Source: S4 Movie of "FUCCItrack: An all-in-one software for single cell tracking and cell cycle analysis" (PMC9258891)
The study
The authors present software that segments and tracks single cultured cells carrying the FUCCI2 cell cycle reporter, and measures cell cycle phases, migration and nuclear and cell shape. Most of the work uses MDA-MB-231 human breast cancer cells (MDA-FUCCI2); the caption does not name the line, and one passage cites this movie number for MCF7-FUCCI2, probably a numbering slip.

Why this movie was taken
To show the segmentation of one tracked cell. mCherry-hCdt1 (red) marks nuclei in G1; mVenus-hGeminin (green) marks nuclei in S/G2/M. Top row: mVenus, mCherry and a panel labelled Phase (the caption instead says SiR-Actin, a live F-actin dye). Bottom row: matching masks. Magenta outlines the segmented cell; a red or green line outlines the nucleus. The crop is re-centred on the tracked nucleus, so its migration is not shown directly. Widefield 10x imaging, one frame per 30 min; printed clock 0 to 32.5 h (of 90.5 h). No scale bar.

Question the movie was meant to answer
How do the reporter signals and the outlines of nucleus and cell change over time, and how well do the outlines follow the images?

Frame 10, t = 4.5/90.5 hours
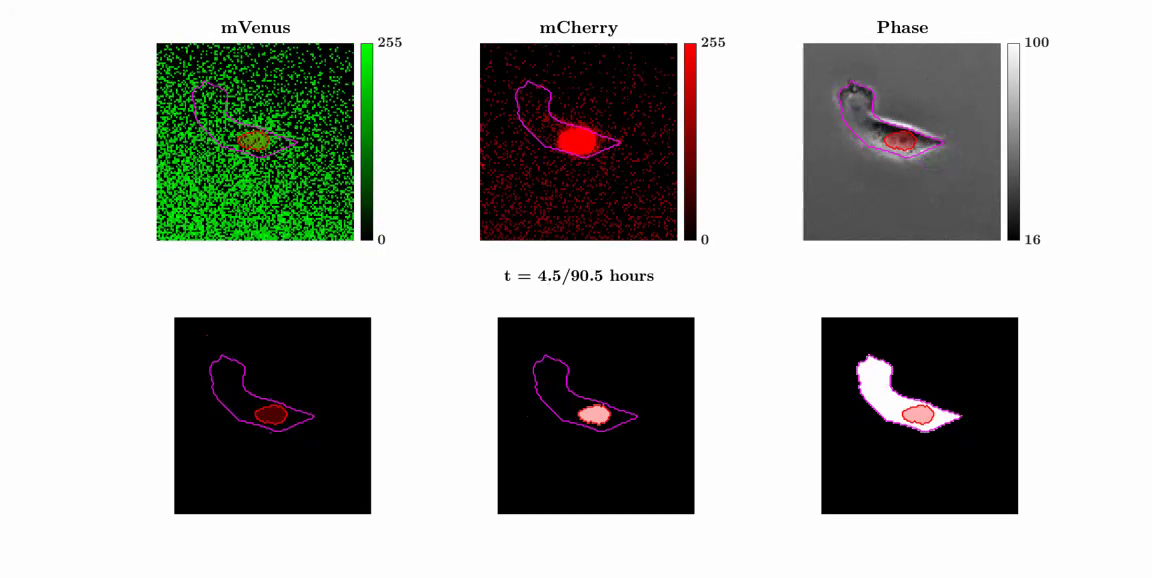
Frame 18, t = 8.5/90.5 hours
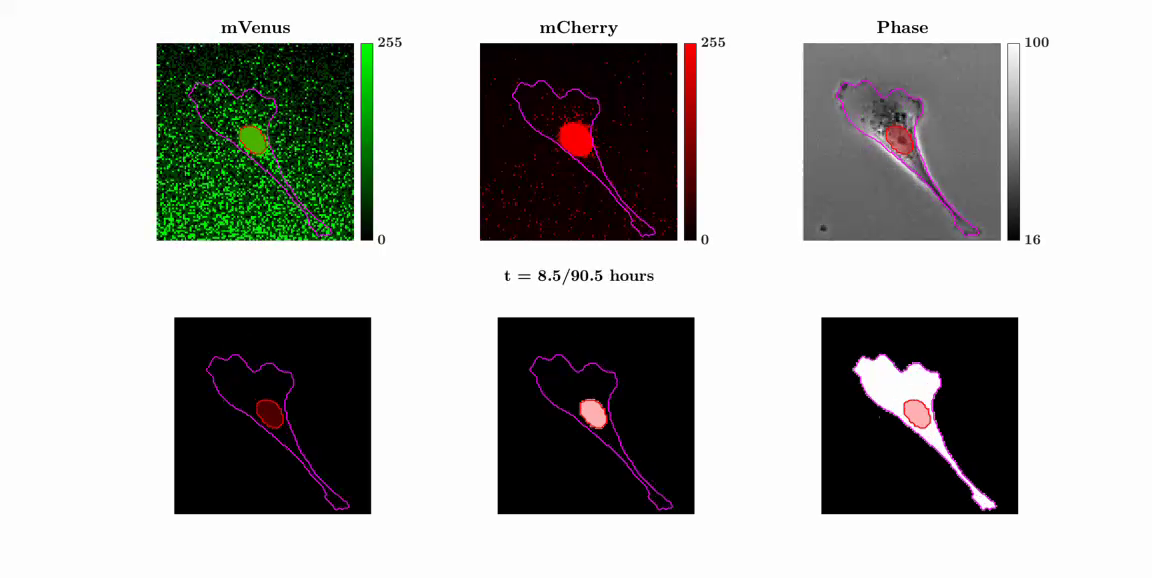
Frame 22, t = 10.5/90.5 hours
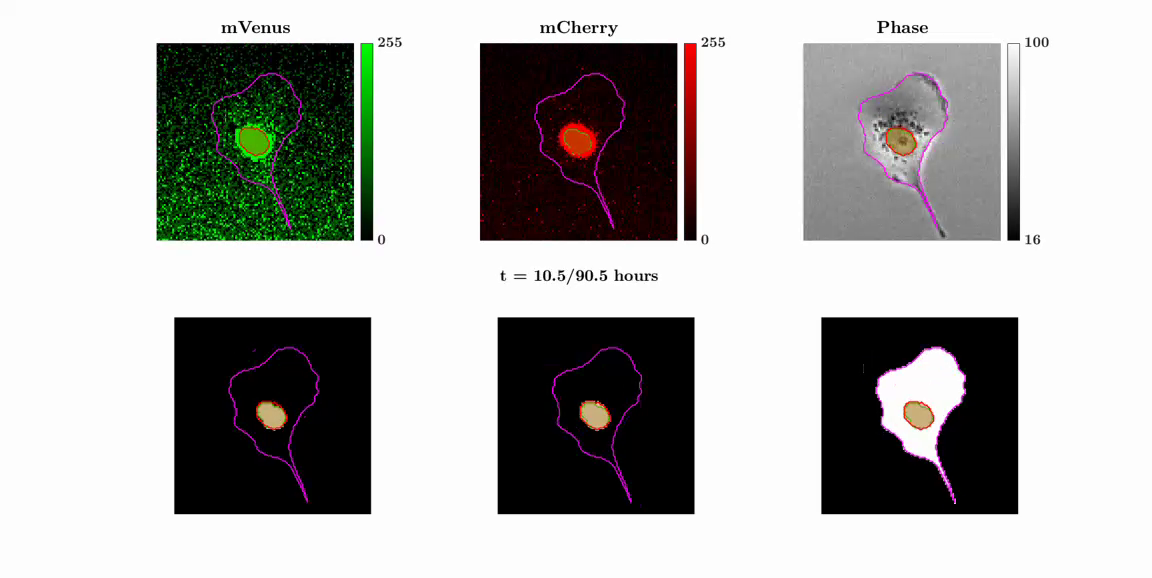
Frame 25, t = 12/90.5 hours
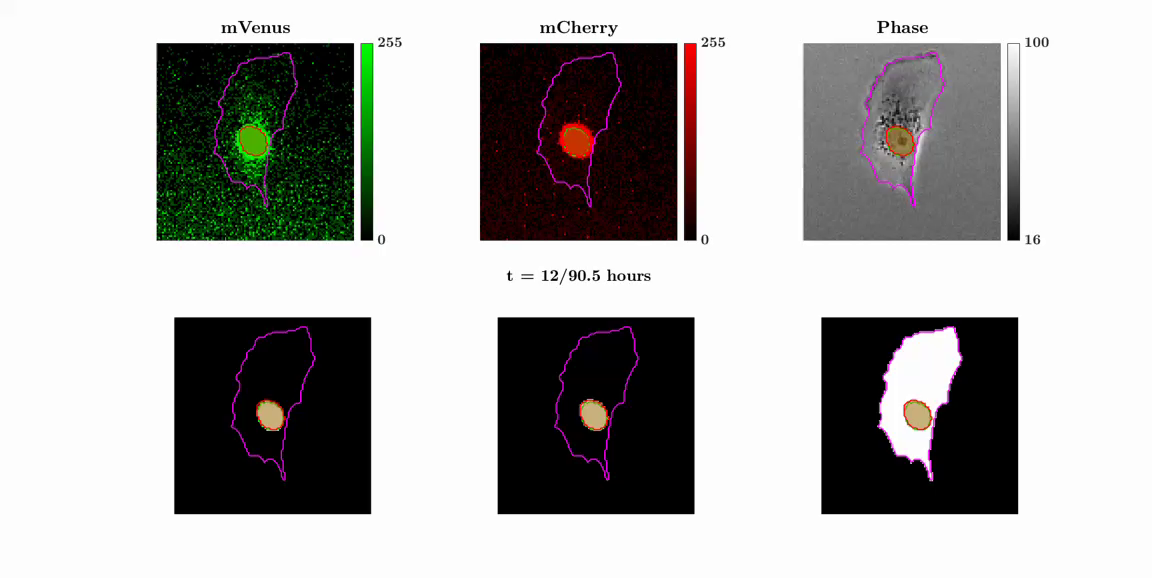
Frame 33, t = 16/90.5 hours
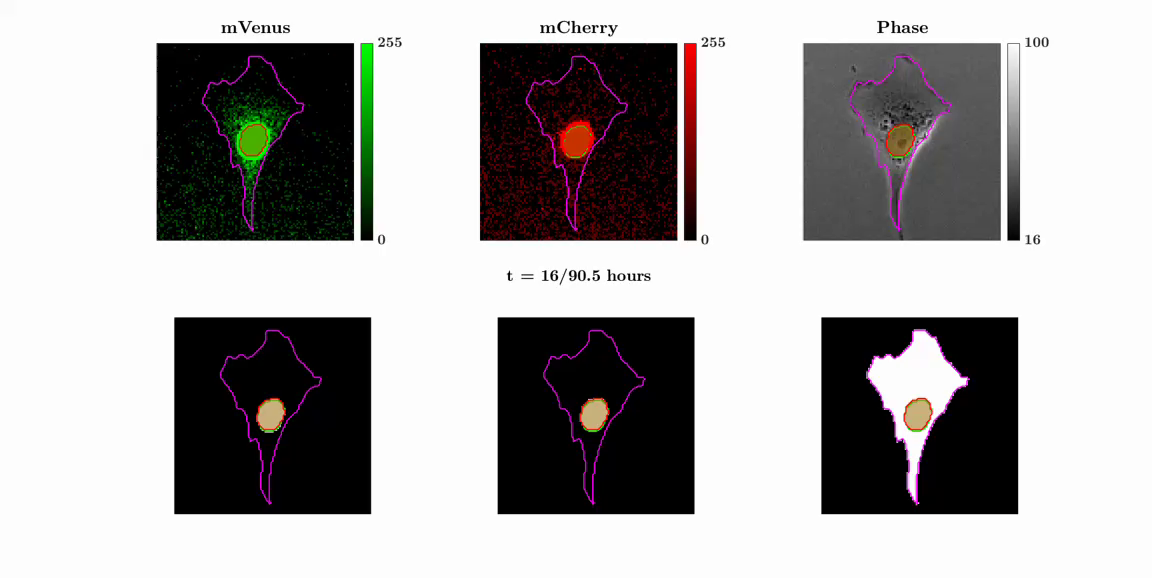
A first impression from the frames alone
Geminin accumulates about 7 h before Cdt1 starts to fall. Seen: even nuclear mVenus-hGeminin emerges at 8-8.5 h and fills its mask at 10.5 h, while mCherry-hCdt1 stays strong. My earlier notes on a fixed-view companion movie put the start of Cdt1 decline near 15 h. Established: geminin rises once APC/C-Cdh1 is off, and SCF-Skp2 clears Cdt1 once S phase begins, so double-positive cells are usually read as early S. Inference: the two switches are uncoupled here. The cell may wait after APC/C inactivation before replicating much DNA, or it may replicate with slow Skp2 action on the fragment. About 23 h then pass from first geminin to mitotic rounding, which is long and could reflect replication stress or light dose. A second cell is also double-positive for hours.

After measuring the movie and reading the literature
Double-coloured nucleus for hours: probably slow reporter handover
In 5 of 5 cells that could be read, the S/G2/M marker appeared before the G1 marker began a net fall, by roughly 2 to 8 hours (5 to 7 in the cell of this movie), which is most simply ordinary early S phase seen through a slowly cleared probe; DNA replication itself was not visible.

The tests that would settle the cause, a replication marker, raw intensities and a low-light control, cannot be run on these files. What can be settled is the order of events, and it is real: geminin before the net fall of Cdt1 in 5 of 5 cells, two by fitting and three by eye.

The movie named in the finding is a poor witness. In S4 the reporter panels appear to be rescaled in each frame, the red nucleus is clipped through 10 h, and the step down at 10.5 h is the change in overlay tint when the green mask joins the red one. S1 follows the same cell on a display that looks constant and mostly unsaturated. There geminin leaves zero at 7.7 h (7.5-8.0), without bleed-through. Mean mCherry falls from 13.8 h, integrated mCherry from 14.8 h, and background is reached by 22 h. The lag is 5 to 7 h depending on definition. Elsewhere it is 4-6 h in S2, roughly 3-4 and 7-8 h in the two S5 daughters, and about 2 h in the published trace of cell #8. So 7 h is the long end of a spread, not a constant.

The claim that the two switches are uncoupled is untested. A stable tag falls only when destruction exceeds synthesis and maturation, so net fall may lag destruction. In both fitted cells integrated mCherry stopped rising about 2 h after geminin onset, which would suit near-joint switching. But mean mCherry was already flat before geminin rose in both, so the break may follow nuclear spreading, and I do not rest the case on it. The S2 cell also kept about 0.4 of its peak mCherry just before mitosis.

The simplest reading is still early S phase seen through a slow probe. Cdt1(30-120) is an SCF-Skp2 substrate, and yellow HeLa cells carrying this class of reporter contain 2 to 4 C DNA; a PIP-degron probe disappears in under 30 min at S start. The 23.5 h from geminin onset to rounding is near the paper's median of 25 h. Light at full LED power every 30 min could lengthen S in all cells; no control in the text read tests this.

The paper draws the yellow state and plots the overlap for cell #8, but I found no stated lag. What is left as new is a lag of roughly 2 to 8 h in five cells, too few and too indirect to mean much. A true pause before replication is not excluded, but nothing here requires it.

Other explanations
(1) Real pause between APC/C inactivation and replication, about 10%: allowed by the lag in every cell and not excluded, because the integrated-intensity argument against it is weak and no replication marker is present. (2) Replication stress or light dose as the main cause, about 6%: 100% LED, 300 ms, every 30 min and long median S/G2/M; but this cell is typical of the set, and there is no low-light control. (3) Display artefact creating the order, about 4%: true for S4 panels (saturation, rescaling, tint), against it the S1 trace and Fig 3B. Modifiers, not full explanations: earlier detection of mVenus (7.7 h by fit versus 9.0 h by 5% rule); dilution and focus (mean fall 13.8 h versus integrated 14.8 h), which shift the lag but not the order.

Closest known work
Nearest: PMC10958192 (opened by passages): Fucci(SA) Cdt1 probe is SCF-Skp2 sensitive; yellow HeLa Fucci(SA)5 cells contain 2-4 C DNA. Same: the double-positive state includes S phase. Differs: HeLa, other fluorophores, flow cytometry, no lag in hours in the passages read. Left as new: only the hour-scale lag and its spread in a handful of MDA-MB-231 cells. PMC11219882 (opened by passages): Cdt1(1-17) in PIP-FUCCI degrades in under 30 min to start S; contrast with the 30-120 probe is inference. PMC7576148 (opened by passages): degron-based APC/C-Cdh1 reporter accumulating linearly in late G1, S and G2; no Cdt1 lag in the passages read. PMC9258891 Fig 3B (opened): same study, shorter lag. The original PIP-FUCCI paper was not found in the searches.

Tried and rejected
Measuring mCherry in S4: saturated and tinted. S4 background noise as a gauge of true mCherry: vignetting and neighbours make it unreliable. Bleed-through: none before onset. The break in integrated mCherry as proof of joint switching: withdrawn as proof, because mean mCherry plateaus before geminin onset. S5 daughter 2 near 14-16, 25 and 30.5 h: neighbour merging or wrong object. Literature searches on MDA-MB-231 FUCCI durations and APC/C point of no return gave no direct lag measurement.

